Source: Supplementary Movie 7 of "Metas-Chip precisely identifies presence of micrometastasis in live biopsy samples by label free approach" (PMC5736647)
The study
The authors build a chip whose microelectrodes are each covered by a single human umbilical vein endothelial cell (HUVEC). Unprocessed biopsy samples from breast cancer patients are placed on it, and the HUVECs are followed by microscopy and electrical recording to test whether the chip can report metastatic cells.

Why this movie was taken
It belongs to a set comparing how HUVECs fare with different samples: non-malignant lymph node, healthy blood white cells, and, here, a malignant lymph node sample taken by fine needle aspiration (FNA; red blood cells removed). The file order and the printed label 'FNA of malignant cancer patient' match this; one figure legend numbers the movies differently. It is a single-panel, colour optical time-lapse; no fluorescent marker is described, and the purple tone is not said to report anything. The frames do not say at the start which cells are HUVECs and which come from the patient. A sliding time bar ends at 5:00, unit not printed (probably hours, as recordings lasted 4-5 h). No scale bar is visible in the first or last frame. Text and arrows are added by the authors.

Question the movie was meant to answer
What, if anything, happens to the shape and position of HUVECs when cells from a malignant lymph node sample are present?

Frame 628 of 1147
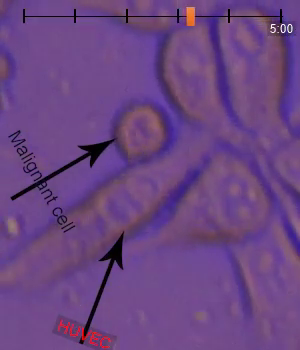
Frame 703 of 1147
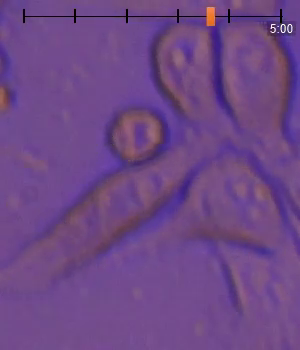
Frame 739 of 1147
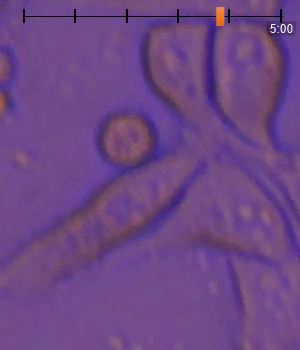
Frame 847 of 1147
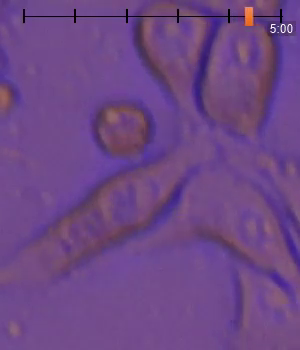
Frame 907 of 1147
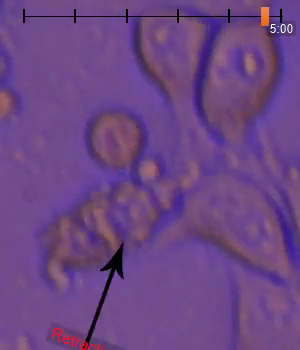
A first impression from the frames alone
The HUVEC becomes quiet, narrow and steep-edged for about two hours before it collapses. Seen: up to about frame 352 the far extension ends in a ruffled, beaded, branching tip, and around 404-466 it is broad. From about 528 the visible part looks smooth and faint with no ruffles. From about 703 the body is narrower and its cleft-side flank has a thicker, darker edge, kept until the collapse. Established: loss of lamellipodial activity and a thicker edge can accompany falling adhesion or spread area. Inference: this may be a slow preparatory phase, so my summary's claim of no warning (threshold, not gradual decline) may be too strong. It matters for the chip because impedance might fall before the visible collapse. Caveat: the true tip lies at or beyond the field limit, and focus also affects edge darkness.

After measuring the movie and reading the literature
A doomed cell's early quieting is not specific
Before it collapsed, this one blood-vessel cell lost its lively ruffled tip but hardly narrowed, and the few surviving vessel cells that could be measured also quietened or narrowed, so these movies do not show a warning sign.

What could not be tested comes first: the tip leaves the field, so whole-cell area and true protrusion rate cannot be measured, and no impedance trace belongs to this cell. All statements rest on one collapsing HUVEC here and one in Movie 8.

The first reader suggested that the HUVEC spends its last two hours becoming quiet, narrow and steep-edged before collapse.

One part stands. The extension loses its ruffled tip: image-to-image change falls from 5.2 to about 1.8, near empty substrate. But the fall starts early, is largely over by frame 650, and the cell then waits more than an hour before rounding up within two or three images at frames 905-911.

The narrowing mostly fails. Over the nucleus the cell stays 57-61 px wide, and near the cluster it widens. After frame 703 only 1 of 6 transects dips, by 14%, with partial recovery; the outermost one had narrowed by 528. The cleft edge does not darken in green; its brown rim looks more even from about 690 as the cleft opens.

Controls, few as they are, speak against a warning sign. The 1 surviving HUVEC measured in Movie 5 narrows by about a third while its outer edge contrast about triples. Four of 4 survivor regions in Movies 7 and 8 quieten, by 38-53%. The doomed cell in Movie 8 falls 57%, hardly more than its survivors, and by eye flattens rather than narrows.

Some measurements go the other way. The tip here lost more activity than its neighbours. Movie 5's upper HUVEC quietened only 20-25% and recovered, so no survivor was shown to do both things strongly. The cropped tip, fewer floating cells and early exposure drift could explain part of the difference. Settling of cells is an inference; what causes the collapse is untested.

The broader idea, that impedance may fall before visible collapse, is already in the paper: Fig. 2b, Fig. 3b and electrode 6 of Movie 4 show drawn-out declines in other traps, though the text calls the change sharp. The nearest outside paper I opened reports electrical weakening slightly before visible gaps in brain endothelium.

The preparatory phase is not supported. What is left is one cropped cell whose tip quietened more than its neighbours.

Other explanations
1. Preparatory loss of adhesion or protrusion specific to the doomed cell (about 12%). For: tip loses proportionally more activity than its neighbours. Against: central width flat, change largely over an hour before collapse, 1 of 1 measured survivor narrows more, Movie 8's doomed cell quietens no more than survivors. 
2. Field-edge effect: the tip leaves the frame and only the smooth shaft stays in the box (about 15% as main cause of the tip change). For: the extension reaches the left border by about frames 467-529. Against: neighbours also quieten. 
3. Focus, exposure or compression drift (about 8% as main cause). For: background green falls 92 to 76, mostly before frame 400; survivors in different movies quieten alike, and fewer floating cells late would also do this. Against: neighbours' texture is steady or rises after frame 500 while tip texture stays low. 
4. Opening of the cleft exposes the flank and makes the rim look thicker: likely for the edge part only.

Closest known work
Nearest outside paper opened: PMC6627833 (passages read): melanoma cells on brain endothelium; ECIS resistance weakens within 30-60 min, gaps seen within hours, microscopy lagging slightly. Same: electrical weakening before visible opening. Differs: confluent monolayer, paracellular, endothelial death infrequent, no account of a single cell's ruffles or width. PMC5736647 (source, opened): same cell and collapse; gradual impedance loss in other traps; no width or ruffle measurement. Abstract openings only, not opened: PMC7309086 (HUVEC micromotion in impedance) and PMC7407199 (elongation without lamellipodium). Left as new: nothing established; only one cropped cell's larger loss of tip activity.

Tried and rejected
Longitudinal kymograph for tip position: tip reaches the field edge. Mid-transect step at 703: treated with caution, label and arrow near the edges. Round-cell texture drop at 703: the arrow disappearing. Neighbours' rise in the last bin (right 5.8, upper 7.5 at 875-950): that bin includes the collapse itself. Template match of Movie 7 to Movie 8: best 0.26, no evidence of one field; the script then ran out of memory and was rerun. Movie 8 collapser texture: contaminated by arrows, not used; its activity is less affected by fixed arrows but may be affected when they are added. Movies 6, 4 and 1 viewed, not measured (cells too small, image too small, different optics and a cluster). Movies 2, 3, 9 not opened.

